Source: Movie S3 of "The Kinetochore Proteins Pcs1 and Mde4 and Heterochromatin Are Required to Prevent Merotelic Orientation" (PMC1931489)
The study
The authors ask how fission yeast (S. pombe), whose kinetochores each bind several microtubules, attach and segregate their chromosomes correctly. They compare wild-type cells with mutants lacking kinetochore proteins (Pcs1, Mde4) or lacking Clr4, which is needed for the heterochromatin on the outer centromere repeats.

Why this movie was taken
It is part of the live imaging that follows kinetochores over time in dividing cells, to complement images of fixed cells. The cells here are clr4Δ (no Clr4) and express Nuf2-GFP, a tagged kinetochore protein, so the bright signal reports kinetochores. There is a single greyscale panel, with no second marker for DNA, microtubules or cell outline. The file has 80 frames of 239 by 109 pixels. No clock or scale bar is visible in the first and last frames, and the frame interval and pixel size are not given in the text available. Other movies in the set show wild-type and pcs1Δ cells.

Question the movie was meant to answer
In cells without Clr4, how do the position, number and shape of the Nuf2-GFP signals change over time as the cell divides?

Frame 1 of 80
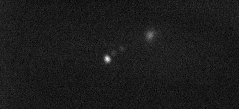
Fission yeast carries three chromosomes, and Nuf2 belongs to the Ndc80 complex that couples their kinetochores to microtubules. In interphase the centromeres normally cluster beside the spindle pole body, so Nuf2-GFP forms one focus. In mitosis, inside an intact nuclear envelope, sister kinetochores attach to opposite poles, and anaphase delivers three to each. Because each kinetochore binds several microtubules, one can be captured from both poles (merotely) and lag. Clr4 methylates histone H3 on lysine 9, building the outer-repeat heterochromatin that recruits extra cohesin; other work links its loss to lagging chromosomes. The movie tests how kinetochores behave without it.

The kinetochores are already unevenly distributed: one compact, bright Nuf2 cluster, a dimmer, diffuse one some distance away, and two faint foci between them, nearer the bright cluster and roughly on the line joining the two. This arrangement would fit an anaphase cell with kinetochores gathered at both poles and one or two left behind, each small focus being weak because it holds few kinetochores. The diffuse cluster probably lies out of focus, so its dimness need not mean fewer kinetochores. With no cell outline or spindle marker, it could instead belong to a neighbouring cell, with the faint foci being unclustered kinetochores earlier in mitosis. Later movement should decide.

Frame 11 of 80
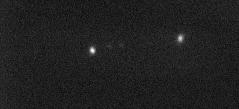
The cell is in anaphase B: the spindle is elongating and carrying the two main kinetochore clusters apart at a fairly steady rate, nearly doubling their separation as the axis swings round. This coordinated movement makes the neighbouring-cell alternative unlikely. The far cluster sharpens as it comes into focus, so some of the gain may be a tilted spindle levelling out. In other work, motors slide overlapping antiparallel midzone microtubules to drive this stage.

The two faint Nuf2 foci are true laggards. They draw close early, then spread apart, and the gap to both main clusters roughly doubles, so neither is being reeled to a pole. Merotelic attachment would explain this: microtubules from opposite poles hold one kinetochore in a tug-of-war, perhaps with more pull toward the nearer pole, given their off-centre position. Unattached kinetochores could also be left behind, though their staying near the axis favours attachment. Their signal falls late on relative to the main clusters, which points to defocus more than bleaching, since bleaching should dim every focus alike; it need not mean Nuf2 loss.

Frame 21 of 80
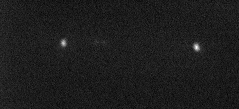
The spindle is still in steady anaphase B: the two main Nuf2 clusters move apart by about another half, with no pause, so the lagging kinetochores are not stalling elongation. Both clusters stay compact, and the change in which is brighter is probably just focus as the axis keeps swinging.

The two laggards, still weak, close to roughly two-thirds of their earlier spacing. Both move away from the spindle's midpoint toward the nearer pole, but more slowly than that pole recedes, so their gap to it still nearly doubles. This fits merotelic kinetochores whose microtubules to both poles lengthen as the spindle grows, with the stronger pull toward the nearer pole. Drag on loosely attached chromosomes could look similar. The earlier spreading of the pair was therefore not a lasting separation. With both in the same spindle half, they may be headed for one daughter; if they are sisters, which Nuf2 alone cannot show, that would cause aneuploidy.

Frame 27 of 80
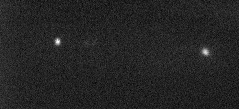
The spindle keeps elongating, but it slows abruptly and the balance of forces on the lagging kinetochores shifts. The main Nuf2 clusters move about a tenth farther apart. Their pace drops within the first two frames to roughly half its earlier value and stays there; both clusters keep a steady sharpness, so a growing tilt is an unlikely cause. In other fission yeast work, microtubule growth also slows abruptly in anaphase B, when the nuclear envelope wraps the midzone (PMC9018073), so the slowing need not come from the laggards.

The laggards hold their distance from the nearer pole at first, then move the same way slightly faster than it recedes, so a gap that had been doubling shrinks by roughly a tenth. The slowing comes first. The microtubules holding them to that pole have probably stopped lengthening and may be shortening, while any to the far pole must still grow or let go. Slower elongation would also let them catch up.

The two foci travel together at nearly constant spacing along the axis, so they may be linked. They could even be two parts of one merotelic kinetochore stretched between poles, rather than two kinetochores. Nuf2 alone cannot distinguish these, but inclusion of both foci in the nearer daughter looks more likely.

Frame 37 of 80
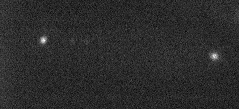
The spindle is still in anaphase B, and it now treats the two lagging kinetochores differently. The main Nuf2 clusters separate by about another sixth, at much the same per-frame pace as just before, so elongation has slowed from its early rate but is not ending.

The laggard closer to the near pole keeps pace with it across a roughly constant gap, so its microtubules to that pole are probably holding their length. The earlier shortening of this gap has not continued, so it was not the start of sustained reeling-in. The other laggard moves the same way but more slowly, and the spacing within the pair nearly doubles along the axis. This weakens the idea of a rigidly linked pair. Opposing pulls could be stretching one merotelic kinetochore or separating two sisters, or two independent kinetochores may have different attachments. Both foci are close to the noise, but their separation recurs. Both remain in the same spindle half, so inclusion in one daughter still looks likely.

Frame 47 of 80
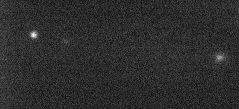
The spindle is still in anaphase B but slowing: the main Nuf2 clusters separate by only about another tenth, roughly two-thirds of the preceding per-frame pace. The far cluster is blurring out of focus, so tilt could hide some lengthening.

The two lagging kinetochores now come together. They stay widely apart through the first half of the interval, then close abruptly, from full spacing to one elongated patch within a single frame, and tighten into one small focus. The outer laggard makes most of the move, going poleward faster than the near pole receded, while the inner one's gap to that pole grows slightly. The patch carries about the combined signal of the two foci, so this is a merger rather than one of them fading. Probably the pull toward the far pole weakened or let go, allowing a stretched merotelic kinetochore to recoil, or an elastic link to draw two kinetochores together. The suddenness fits such a release, and repeated opening and closing favours a compliant link, though independent kinetochores meeting remains possible. The merged focus has not reached the pole.

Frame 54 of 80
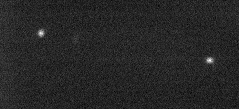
The spindle has reached its full length and probably come apart, ending anaphase B. The two main Nuf2 clusters first hold their separation, then both turn back toward the middle of the cell, closing by nearly a tenth over the last three frames. That is faster, per frame, than the spindle's steady early lengthening, so it looks like recoil after the loss of a strut rather than slow drift. The far cluster moves about twice as far as the near one. It also sharpens, joining the near one in focus, so increasing tilt is an unlikely cause. In other fission yeast work, the nuclear envelope opens locally at the bridge between the daughter nuclei at the end of anaphase, exposing the spindle to factors that trigger its disassembly (PMC9018073). With no microtubule marker, disassembly here is inferred.

The lagging kinetochores remain one weak patch that does not resolve into two again. The patch reverses along with the near cluster, and its gap to it stays nearly constant, widening slightly at most. This shared movement suggests that it sits inside the near daughter nucleus, probably toward the side opposite the spindle pole body. It has still not rejoined the cluster. Inclusion in that daughter now looks more secure, although a nuclear-envelope marker would be needed to prove it.

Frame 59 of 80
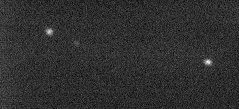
The spindle's hold on the daughter nuclei appears to have relaxed, and the lagging kinetochore is now moving independently of the main axis. The main Nuf2 clusters close by about 7% more over the first two frames, completing the recoil, then hold their separation with only small fluctuations. The far cluster swings inward and back out. The inward recoil has therefore stopped, with no renewed elongation, as expected if the midzone no longer pushes.

The gap from the lagging patch to the near cluster, constant at first, then shrinks by about a sixth. The patch also leaves the line joining the two clusters, near which it had stayed until now. A chromosome pulled taut between poles should remain on that line, so any link to the far pole has probably been lost or gone slack. Rounding or rotation of the daughter nucleus could produce the same approach, as could microtubules drawing the kinetochore in. Because both main clusters shift the same way late on, whole-cell drift obscures which partner moves. The patch has not joined the cluster.

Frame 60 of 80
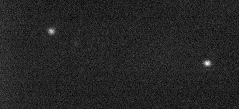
The daughter nuclei remain in the relaxed state that follows spindle breakdown, with little change over this single frame. The near Nuf2 cluster shifts slightly inward while the far one barely moves along the axis, so their separation falls by only a percent or two, within the recent fluctuations. With no midzone pushing outward, a spindle pole body and its clustered kinetochores could wander like this.

The gap to the lagging kinetochore narrows by roughly a twentieth, but the cluster makes that move and the lagging patch stays almost still. Whole-cell drift cannot explain this step, which favours rotation or reshaping of the daughter nucleus over microtubules reeling the kinetochore in, though one small step is weak evidence. The patch still lies off the line joining the main clusters, consistent with a lost or slack link to the far pole. It is now barely above the noise, so its fading cannot be read as Nuf2 leaving the kinetochore.

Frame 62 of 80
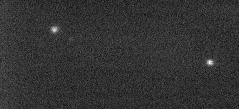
The lagging kinetochore is now heading back toward its daughter's main centromere cluster, much faster than before. Its gap to the near Nuf2 cluster shrinks by nearly a third over two similar steps, while the two main clusters keep an almost constant separation. The spindle is neither pushing nor recoiling, so the movement is local to the near daughter.

The laggard makes most of this approach, moving poleward while both main clusters shift slightly the other way. That weakens my last note's preference for nuclear rotation or reshaping. Probably remaining microtubules from the near spindle pole body are drawing the kinetochore in now that any opposing pull has gone; recoil of stretched chromatin is also possible. Rotation in depth could still shorten the apparent gap.

The laggard keeps its sideways offset from the line joining the main clusters, consistent with no taut link to the far pole. It remains a separate, very weak focus, so it has not yet rejoined the cluster.

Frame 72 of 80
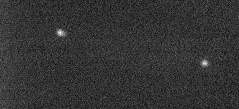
The lagging kinetochore rejoins the main centromere cluster of the near daughter. Its gap to that Nuf2 cluster halves within the first few frames, then closes more slowly until the weak focus becomes a shoulder on the cluster and can no longer be resolved separately. This continuous approach argues against the focus simply fading or leaving focus. Most of its sideways offset also disappears, as expected if it is drawn toward the spindle pole body by remaining microtubules or recoiling chromatin. The cluster remains slightly elongated on the side where the laggard arrived, so it may be docked beside the other centromeres rather than fully packed among them.

Late on, the far cluster moves inward and the main separation falls by about 7%, probably renewed drift of the daughter nuclei without a pushing midzone, although tilt could contribute.

The attachment fault has therefore ended in late inclusion, but Nuf2 alone cannot show whether this daughter received the correct chromosome set.

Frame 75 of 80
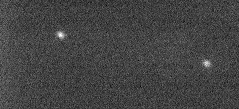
The near daughter has kept its late-arriving kinetochore. No separate Nuf2 focus reappears, and the shoulder on the near cluster is lost or reduced to a slight asymmetry that varies between frames. The kinetochore has probably packed closer to the other centromeres at the spindle pole body, as in interphase clustering, although a turn of the cluster in depth could also hide the shoulder.

The daughter nuclei still behave as unconnected bodies. The far cluster moves inward, cutting the main separation by about 5%, then swings back out to slightly beyond its starting distance, while the near cluster shifts much less. This excursion is reversible, but the earlier 7% approach is not recovered, so a wander may be riding on a slower inward drift. A resumed spindle push would be expected to give steady outward movement, so cytoplasmic microtubules nudging the far nucleus or its spindle pole body are more likely, though there is no microtubule marker to show this.

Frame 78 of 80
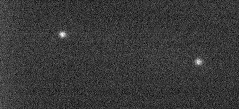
The far daughter's centromere cluster swings inward again, so its nucleus or spindle pole body is still moving freely with no spindle fixing its distance from the sister. The main separation holds over the first frame, then falls by about 7% in two steps. The far Nuf2 cluster makes roughly four-fifths of this move while the near one shifts little, so whole-cell drift cannot explain it. The cluster stays sharp, which makes a large tilt in depth less likely.

This repeat of the earlier excursion supports a back-and-forth wander, though a slow net inward drift is not excluded. Cytoplasmic microtubules pushing from the cell end could move the whole nucleus; alternatively, the nucleus could turn in place, carrying its attached centromeres around. Nuf2 alone cannot separate these.

Each daughter keeps one compact focus, and no kinetochore reappears between them, consistent with the late arrival remaining clustered.

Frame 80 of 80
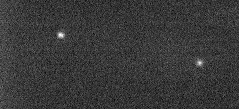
The daughter nuclei keep wandering independently after mitosis, and the inward swing does not continue. The two main Nuf2 clusters separate by only about 2% in the first step, with both shifting outward by similar small amounts, then hold. That is within the recent fluctuations, recovers only part of the last 7% approach and gives no sign of renewed spindle elongation. The clusters end about one-eighth closer than when the first recoil settled, so the wander appears to ride on a slow net inward drift, perhaps the nuclei settling toward the middles of the forming daughter cells.

Each daughter ends with one compact kinetochore focus and no Nuf2 signal resolved between them, so the late arrival has probably stayed clustered near its spindle pole body. The slight broadening of one focus and dimming of the other are no more than noise or focus changes.

In this clr4Δ cell, then, kinetochores lagged through anaphase B without stopping the spindle, and were gathered into one daughter only after it stopped elongating. Merotely fits their behaviour but was not seen directly, and Nuf2 alone cannot show whether the final chromosome sets are equal.

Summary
Microtubules must pull sister kinetochores to opposite poles before anaphase B carries the poles apart. In this clr4Δ cell, two weak Nuf2-GFP foci already lagged between the two main clusters in frame 1. The spindle roughly tripled the separation of the main clusters by frame 27. Its pace fell abruptly by nearly half at frames 22–23, and it lengthened until about frame 47, then held to frame 51. The laggards stayed in one spindle half, near the axis, and their spacing opened and closed until they merged suddenly at frame 44. Merotelic attachment would explain this, but no microtubules were imaged.

The main clusters then recoiled, closing by about 15% between frames 51 and 56, probably because the midzone came apart. By frame 59 the merged laggard had left the line joining them. It approached the near cluster quickly from about frame 60, touched it by frame 66 and was no longer separate by frame 68. From frame 59 to 80 the main clusters fluctuated but ended about one-eighth closer, so a net inward drift underlies the wander. Times are frames only, because the interval is unknown.

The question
The movie answers this partly. Position: the main clusters move apart until about frame 47, recoil from frame 52, then wander inward, while the laggards stay in the near half and return late (frames 57–68). Number: resolved foci fall from four (frame 1) to three (from frame 44) to two (from frame 68 to 80). Shape: the main clusters stay compact, the laggards pass through an elongated patch as they merge, and the near cluster is briefly elongated after receiving them (still broad in frame 72).

Weak signal and focus changes limit counts and shapes. The movie opens in anaphase, so it misses how the fault arose. In the wild-type movie of the same set, all kinetochores resolve into two clean clusters as soon as they separate, with none left between; two other clr4Δ movies in the set also show laggards. That supports a link to losing Clr4, but a few chosen cells cannot give its frequency.

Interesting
1. The lagging foci spread and closed repeatedly, then merged within one frame while keeping about their combined signal. They could be one kinetochore stretched by opposing microtubules, or two joined by elastic chromatin. Confidence is moderate for the movement and low for the cause. Tagging one centromere with lacO/LacI-GFP alongside Nuf2-mCherry, with labelled tubulin, would separate these.

2. The laggard rejoined its cluster only after elongation ended, starting about five frames after the recoil began. Loss of an opposing pull could free it to be drawn in by microtubules or recoiling chromatin. Confidence is high for the order and low for the mechanism. Imaging tubulin and a spindle pole body marker, and depolymerising microtubules with MBC just after spindle breakdown, would test this.

3. Elongation slowed abruptly at frames 22–23, just before the laggards began catching up with the near pole. Laggards might resist the spindle, or an independent slowing might let them catch up; microtubule growth is known to slow abruptly in anaphase B when the nuclear envelope wraps the midzone (PMC9018073). Confidence is high for the slowing and low for its cause: another clr4Δ cell with a laggard shows no such slowing, and the wild-type movie ends too early to compare. Comparing elongation in clr4Δ cells with and without laggards, and in wild type, with a nuclear-envelope marker, or cutting the link by laser, would test it.

